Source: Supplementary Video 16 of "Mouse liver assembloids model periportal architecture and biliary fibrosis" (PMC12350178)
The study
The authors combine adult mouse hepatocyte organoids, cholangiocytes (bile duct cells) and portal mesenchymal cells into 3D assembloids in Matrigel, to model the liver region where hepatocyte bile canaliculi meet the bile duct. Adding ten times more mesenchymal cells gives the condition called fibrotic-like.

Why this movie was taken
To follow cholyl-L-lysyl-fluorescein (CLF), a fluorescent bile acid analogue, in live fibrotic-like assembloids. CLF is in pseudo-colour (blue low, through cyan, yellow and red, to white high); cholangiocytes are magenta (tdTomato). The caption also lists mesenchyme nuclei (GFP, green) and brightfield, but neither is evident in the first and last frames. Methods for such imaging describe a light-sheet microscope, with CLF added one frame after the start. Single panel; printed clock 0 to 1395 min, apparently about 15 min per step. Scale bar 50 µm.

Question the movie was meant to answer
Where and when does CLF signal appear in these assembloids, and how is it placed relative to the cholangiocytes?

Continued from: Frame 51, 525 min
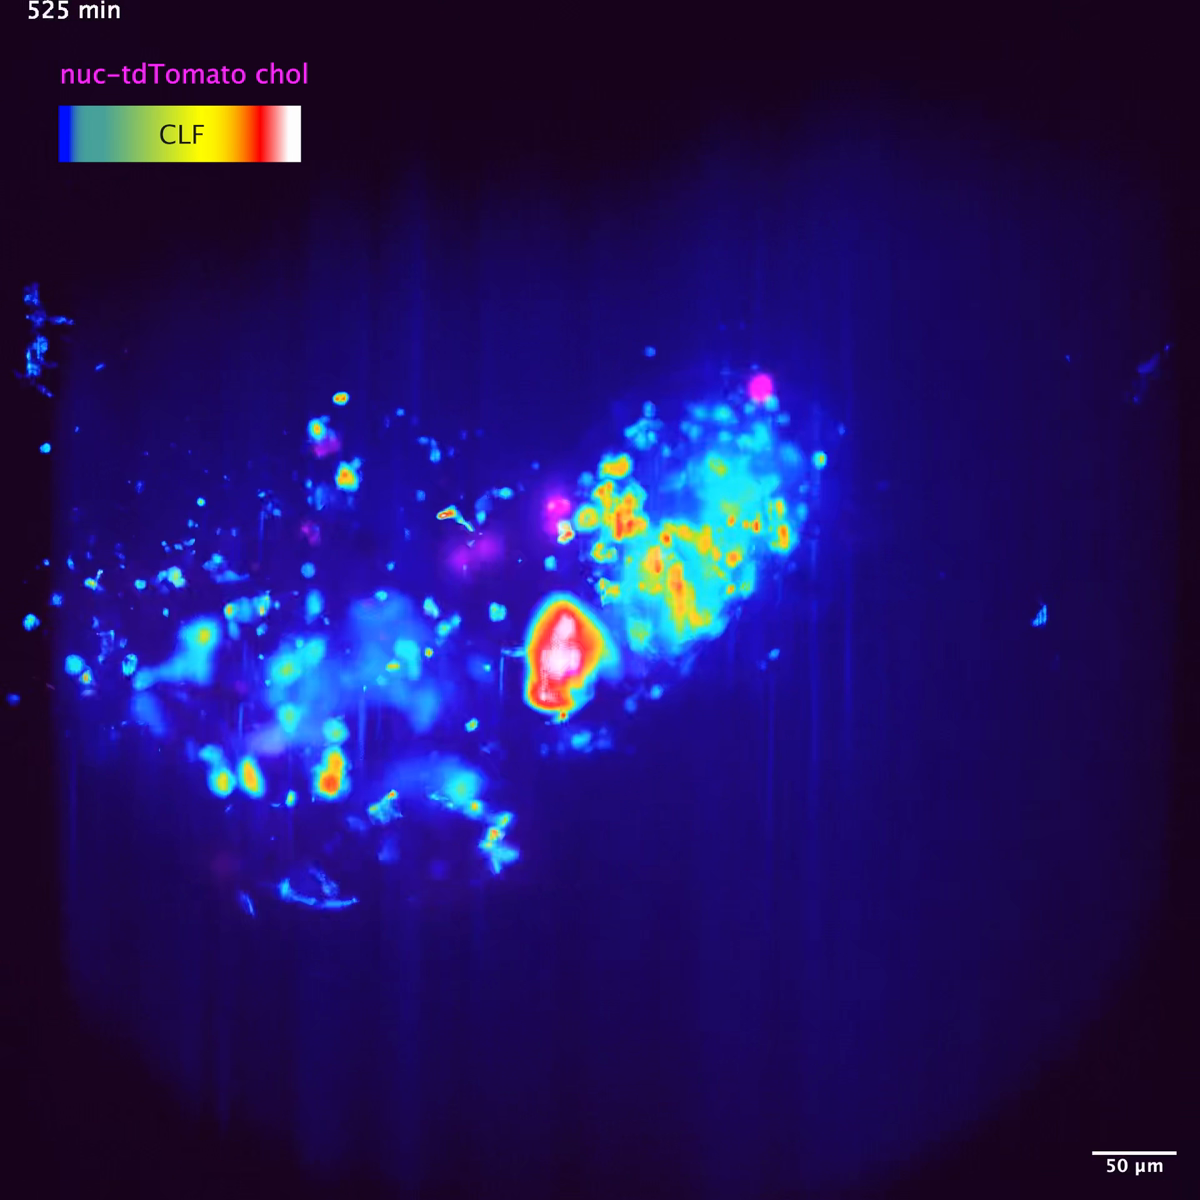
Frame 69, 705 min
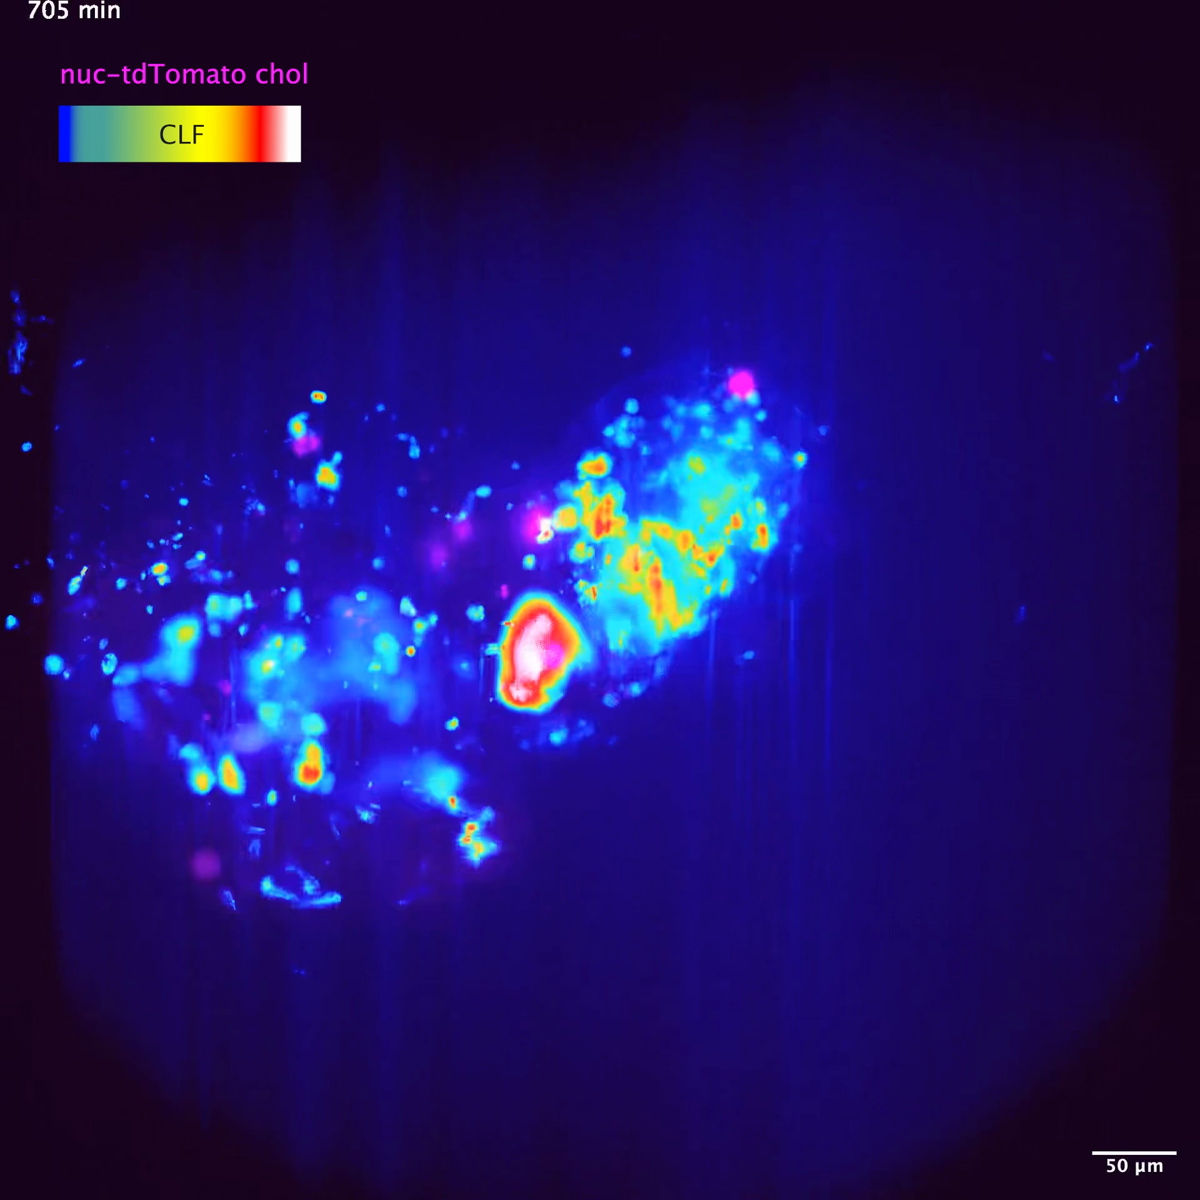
The assembloid is now close to steady loading: most tissue holds its CLF with little further gain, while the body around the one cholangiocyte still concentrates dye slightly. Its near-maximal core broadens a little, most clearly after about 645 min, within an almost unchanged outline, so a bounded space or cell mass is still trapping or binding CLF. The display is near its ceiling there, so the core's real gain may be larger. A tdTomato spot now sits at the core's flank rather than centrally, which would suit a cell bordering a lumen, but one nucleus does not make an epithelium.

In the heavily loaded lobe, the diffuse signal and compact spots keep much the same pattern, suggesting that entry and loss nearly balance, or that storage sites are full. No canalicular network forms.

The cholangiocyte beside this lobe still touches an intense punctum, but this is the spot that was there before CLF was added, so it does not show uptake. Its blurred neighbours resolve into two spots. Two further tdTomato nuclei sharpen, one at the upper and one at the lower margin of the other lobe, probably through movement into focus. Neither fills with CLF.

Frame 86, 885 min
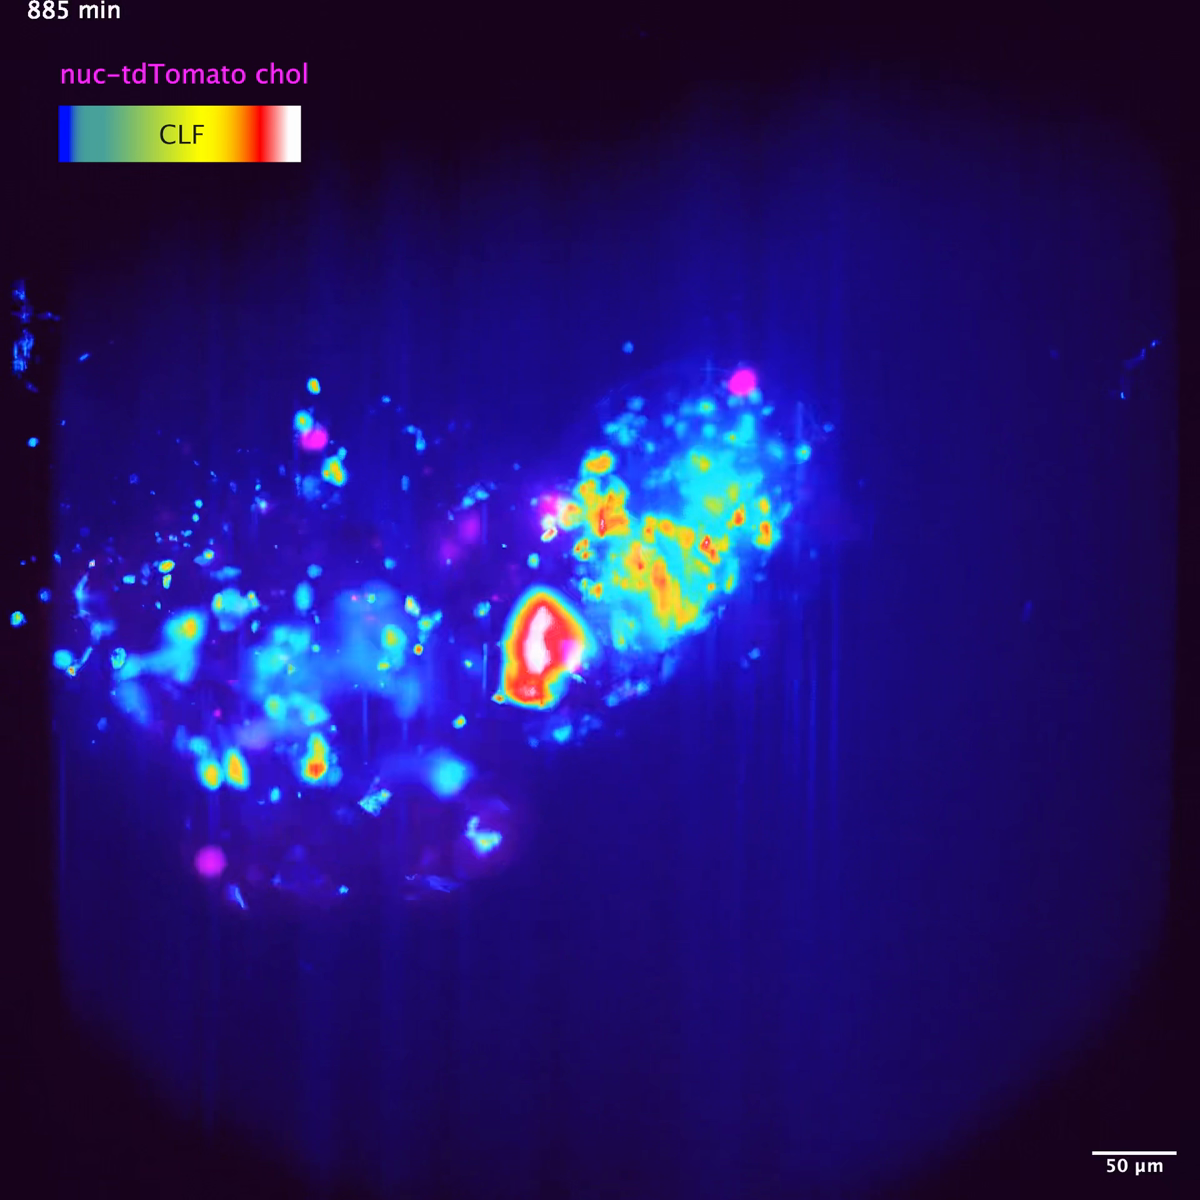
The assembloid now holds its CLF near a steady state, with entry roughly matched by loss, and still shows no drainage toward a duct. The body around the one cholangiocyte has stopped gaining: its near-maximal core fluctuates without trend and the outline holds. Its tdTomato nucleus slides outward, from about 13 to more than 20 µm off the body's centre, with no ring of cholangiocytes around it. That makes it less likely to be the body's own nucleus.

The clearest event is at the lower margin of the other lobe, where a cluster condenses by about 735–765 min into a body roughly 20 µm across. It is brightest from about 795 to 840 min, ending as a V with two maxima, weakens by 870 min and loses most signal by 885 min. A dying cell that loads dye and then leaks could do this, but so could a cell turning through the imaged plane. Nearby strands come and go, the adjacent tdTomato spot sharpens and a faint tdTomato-channel haze builds along the same margin, which favours tissue moving toward the plane.

The heavily loaded lobe keeps its layout. Some of its compact spots now merge into bands 15–20 µm wide, too broad for a canalicular network.

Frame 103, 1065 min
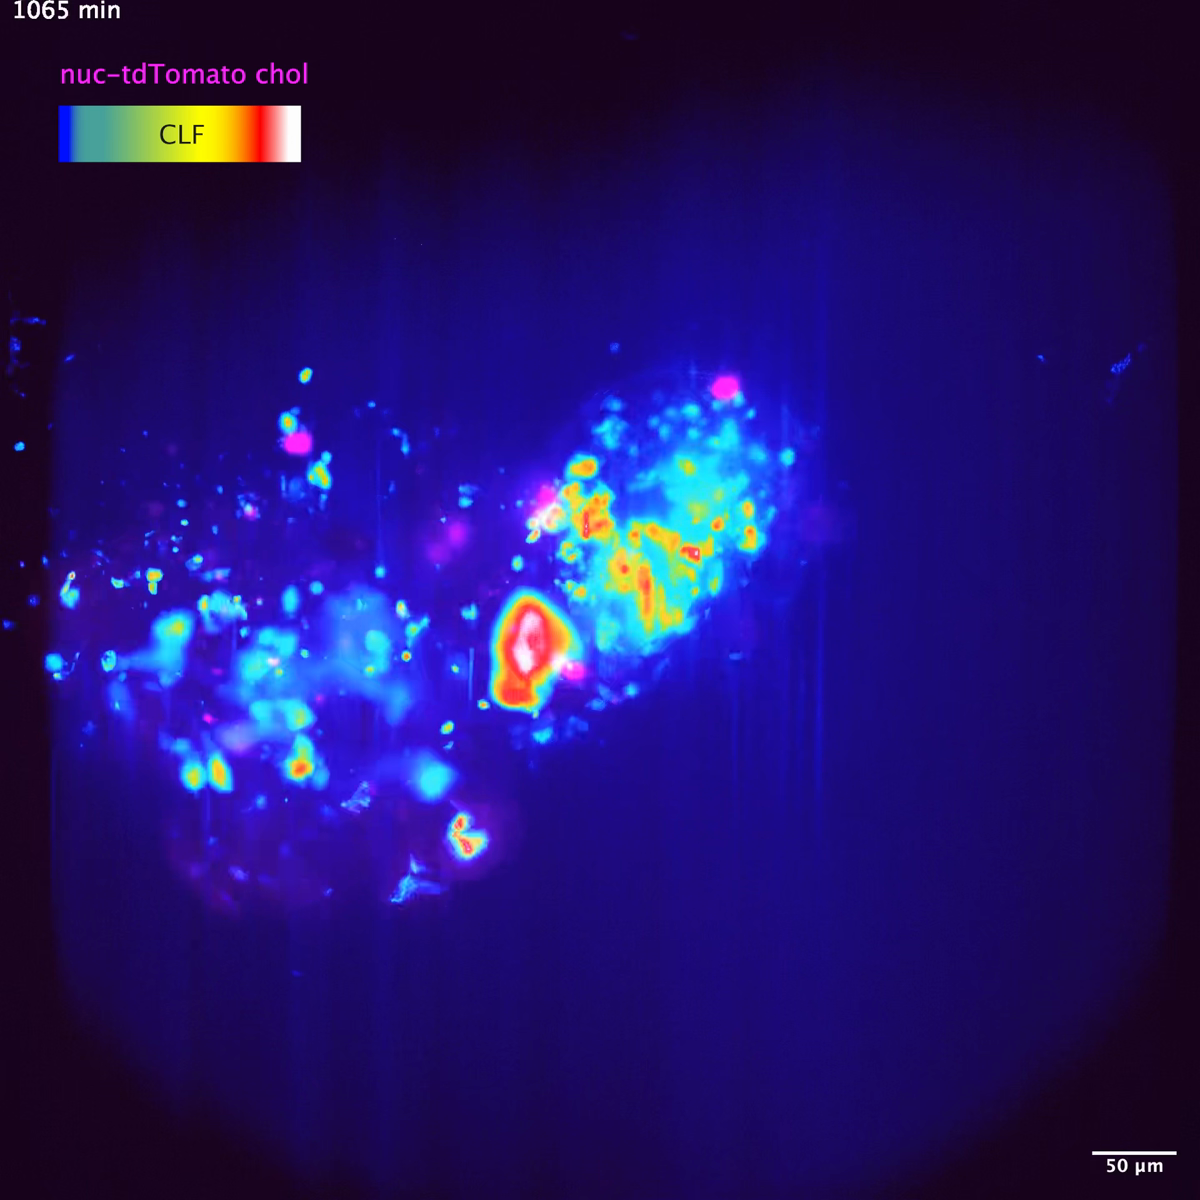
The assembloid is holding its CLF near steady state, with no visible drainage, while some of its cells keep moving. In the heavily loaded lobe, bright spots and diffuse signal keep their pattern, so dye there is stored or turning over in place. The bright body keeps its outline, but its near-maximal core, broad until about 990 min, roughly halves in area by 1065 min. The rest of the tissue does not dim, so this is a local loss, redistribution or slight tilt of the body rather than weaker illumination.

The tdTomato nucleus on this body moves farther outward, to about 30 µm from its centre, and now lies at or just beyond its edge. That makes the body less likely to be this cholangiocyte's own cytoplasm; a neighbouring lumen or cell mass fits better, still without a cholangiocyte ring.

The cluster at the lower margin nearly vanishes at 900–930 min, returns from about 960 min and becomes intensely bright by 1005–1065 min. This recovery argues against a leaking cell and favours movement through focus, perhaps with further loading. The tdTomato spot at the same margin peaks at 930 min, shrinks while staying bright at 945–960 min, leaves a remnant at 975 min and is gone by 990 min, by leaving the plane or by cell loss.

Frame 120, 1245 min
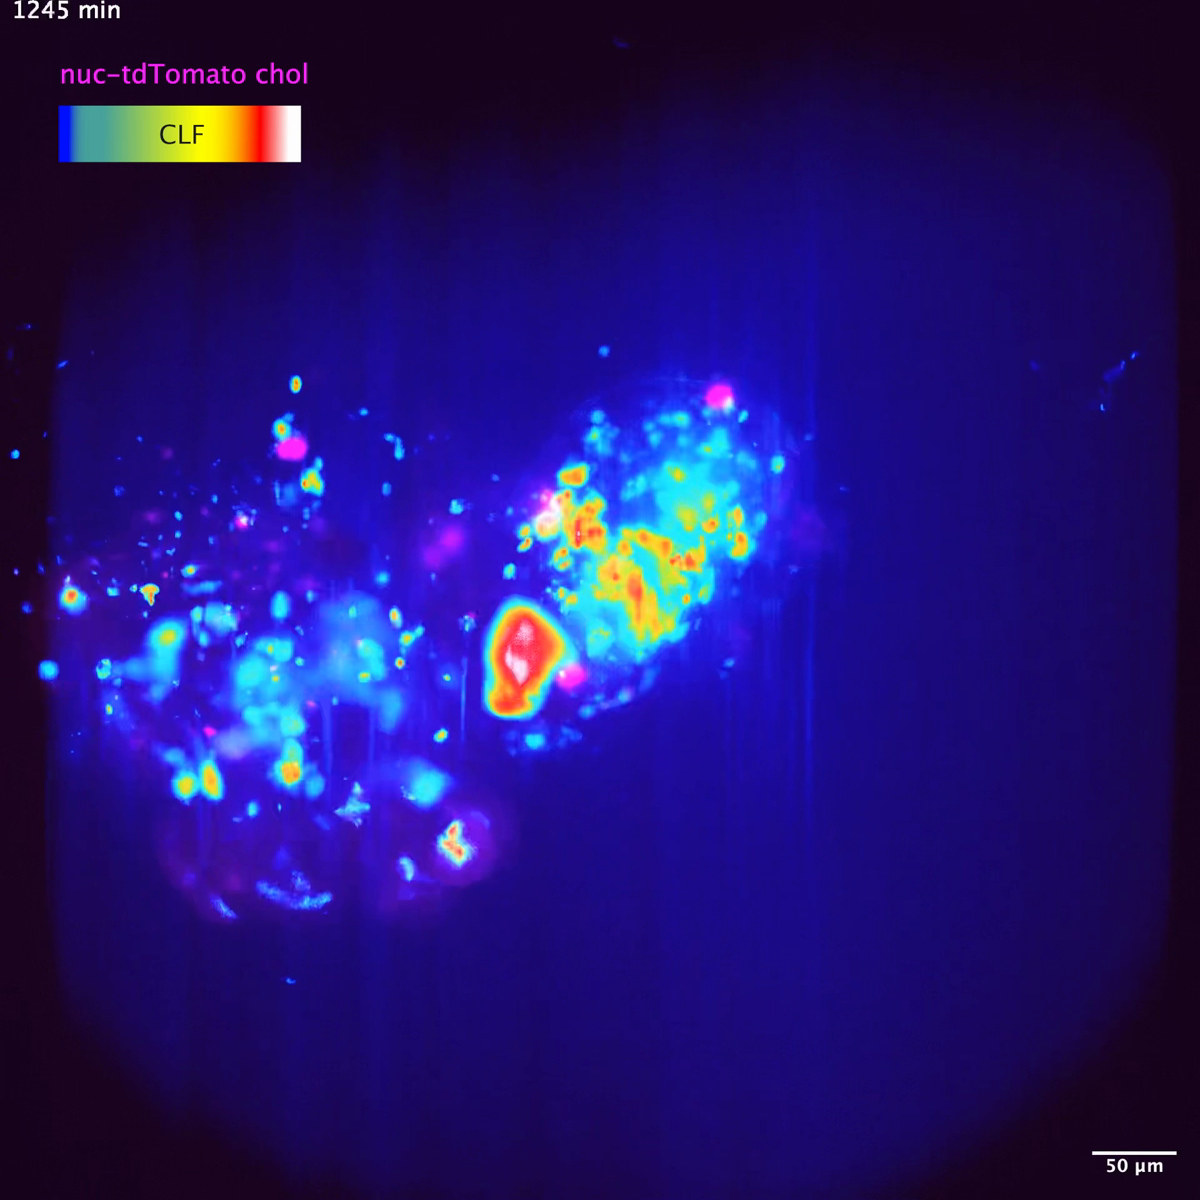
The assembloid stays near steady state for CLF overall, storing dye or turning it over in place with no visible drainage. In the heavily loaded lobe, diffuse signal and bright patches keep their layout. The bright body is the exception: it keeps its outline, but its near-maximal core shrinks by about half again and the interior becomes more even. Because the lobe does not dim and the gel haze rises slightly, this fits slow net loss, dye evening out inside, or the body tilting. The tdTomato nucleus remains at its edge, without a cholangiocyte ring.

The lower-margin cluster dims by 1110 min, then recovers from 1185 to 1245 min in a new shape. A second cycle makes movement through the imaged plane more likely and loading less so. It sits inside a rounded tdTomato-channel haze, perhaps a small cyst or cell mass, while strands rearrange along the same margin, probably from motile or flattened cells or loose material.

One small patch at the other lobe's outer edge brightens progressively from about 1155 min and becomes more compact, which fits a cell rounding up and concentrating CLF, though tilting could also do this.

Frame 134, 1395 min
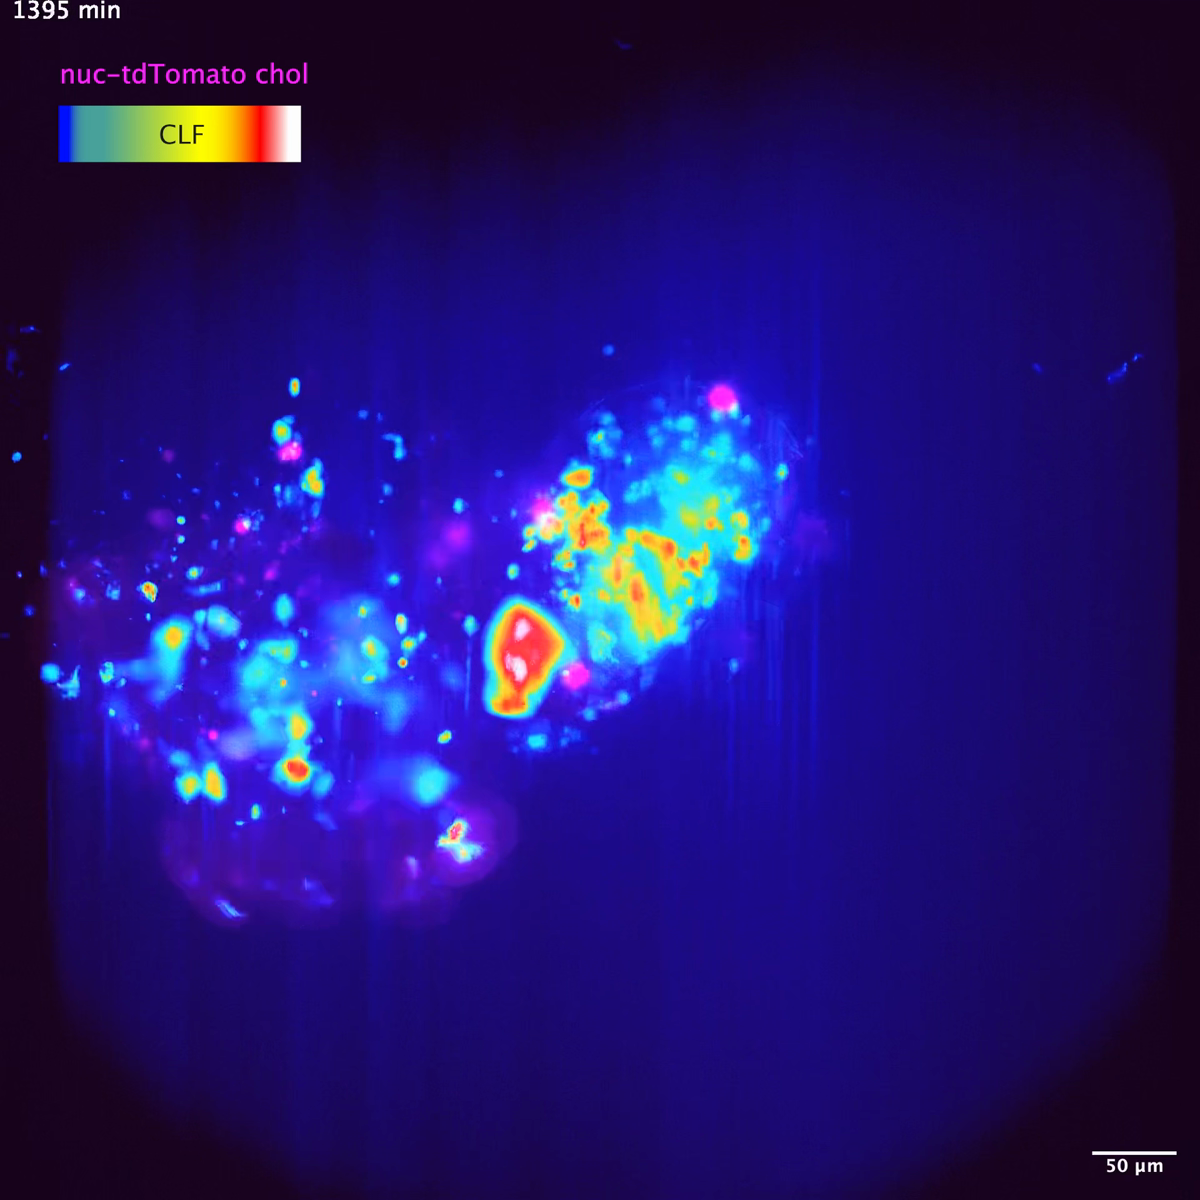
The assembloid ends the recording still storing CLF in separate compartments near steady state, with no visible bile route from hepatocytes to a duct. The heavily loaded lobe keeps its diffuse signal, compact spots and broad bands, none of which form thin branching canaliculi. The bright body has stopped losing signal; it keeps its outline, with two maxima in its core and the tdTomato nucleus at its edge.

The patch at the other lobe's outer edge peaks at 1305 min, then loses most of its CLF signal by 1320 min, flickers weakly and is nearly gone by 1380 min. That weakens the idea of a cell stably concentrating dye: it may have leaked or left the plane.

One cholangiocyte nucleus at the upper margin, compact until 1365 min, gains bright CLF-channel patches at 1380 min and looks smaller and broken up at 1395 min. A dying cell becoming permeable could do this; a neighbouring CLF spot sliding over it, or defocus, remains possible.

At the lower margin, the tdTomato-channel haze keeps strengthening and outlines a broad dome, possibly a cyst wall or tissue moving into view; CLF does not fill it. Excess mesenchyme may block drainage, but this movie alone cannot show that.

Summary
In liver, hepatocytes take up bile acids and export them into canaliculi that drain into cholangiocyte-lined ducts; portal mesenchyme supports this border. Here, with tenfold mesenchyme, the assembloid accumulated CLF but formed no visible continuous route. At 0 min it held only isolated background spots. CLF rose little before about 45 min, appeared in marginal patches by 60–75 min and spread through much of the tissue by 165 min. By 270 min, one lobe combined diffuse signal with compact spots of about 4–9 µm, probably loaded hepatocytes with closed pockets, vesicle clusters or dye-binding remnants. A bounded body of about 45 by 65 µm, visible from 90 min, concentrated the most dye, gaining a near-maximal core by 525 min. Most tissue was near steady state by about 525–705 min. The body held its peak from about 690 to 990 min, then its core shrank to about a third by 1245 min while the loaded lobe stayed constant. The tdTomato nucleus over it drifted from its centre to beyond its edge by 1065 min. Marginal structures came and went. Free dye or scatter raised the gel background, so faint diffuse gains are uncertain.

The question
The movie answers this partly. It shows when and where CLF appears: tissue-wide by 165 min, then concentrated in the body, the spot-rich lobe and scattered patches (270, 525 and 1395 min). Most visible cholangiocytes stay CLF-poor. One lies beside the body; another touches a bright punctum that was there before CLF was added. None form a ring around a CLF-filled lumen, so I see no drainage into a duct. The study's ordinary assembloid (Supplementary Video 12) looks different: CLF lies in thin branching lines, and a cholangiocyte-bordered lumen fills from about 90 min, empties by about 385 min and refills by about 630 min. A structure with poorly placed cholangiocytes (Supplementary Video 14) is closer to this one, with diffuse CLF and CLF-poor cholangiocytes. The movie cannot exclude a route outside this view, because hepatocyte borders are unlabelled, cholangiocytes show mainly as nuclei, and depth is uncertain. Single examples cannot attribute the difference to excess mesenchyme.

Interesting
1. The bright body fills within a nearly fixed outline, never empties abruptly as the ordinary lumen does, and slowly loses its core after about 990 min while its tdTomato nucleus moves off it. It could be a closed lumen or a permeable, dye-binding dead cell mass; I am confident of the boundary but not its identity. Full z-stacks, KRT19 and ZO-1 staining, a death dye and photobleaching recovery would separate these.

2. One lobe keeps compact spots, and streaks that grow from about 25 to 30–40 µm long but about 10 µm wide, without a thin network. These could be dilated, sealed canalicular pockets or loaded cells; my confidence in the pockets is low to moderate. MRP2 and ZO-1 staining, a lysosome dye, transporter inhibitors and CLF washout would test this.

3. Cholangiocyte nuclei are unstable late on: one at the lower margin shrinks while bright and vanishes between 930 and 990 min, and one at the upper margin gains CLF-channel signal and breaks up at 1380–1395 min. Cell death would suit the loss of integrity the authors report in fibrotic-like assembloids (Supplementary Video 15), but leaving the plane could explain the first; confidence is low. A death dye with z-stacks would test it. A tdTomato-channel haze also builds from about 500 min into a CLF-poor dome at the lower margin, perhaps an isolated cyst, autofluorescence or tissue moving into view; KRT19 staining and an unlabelled control would help.

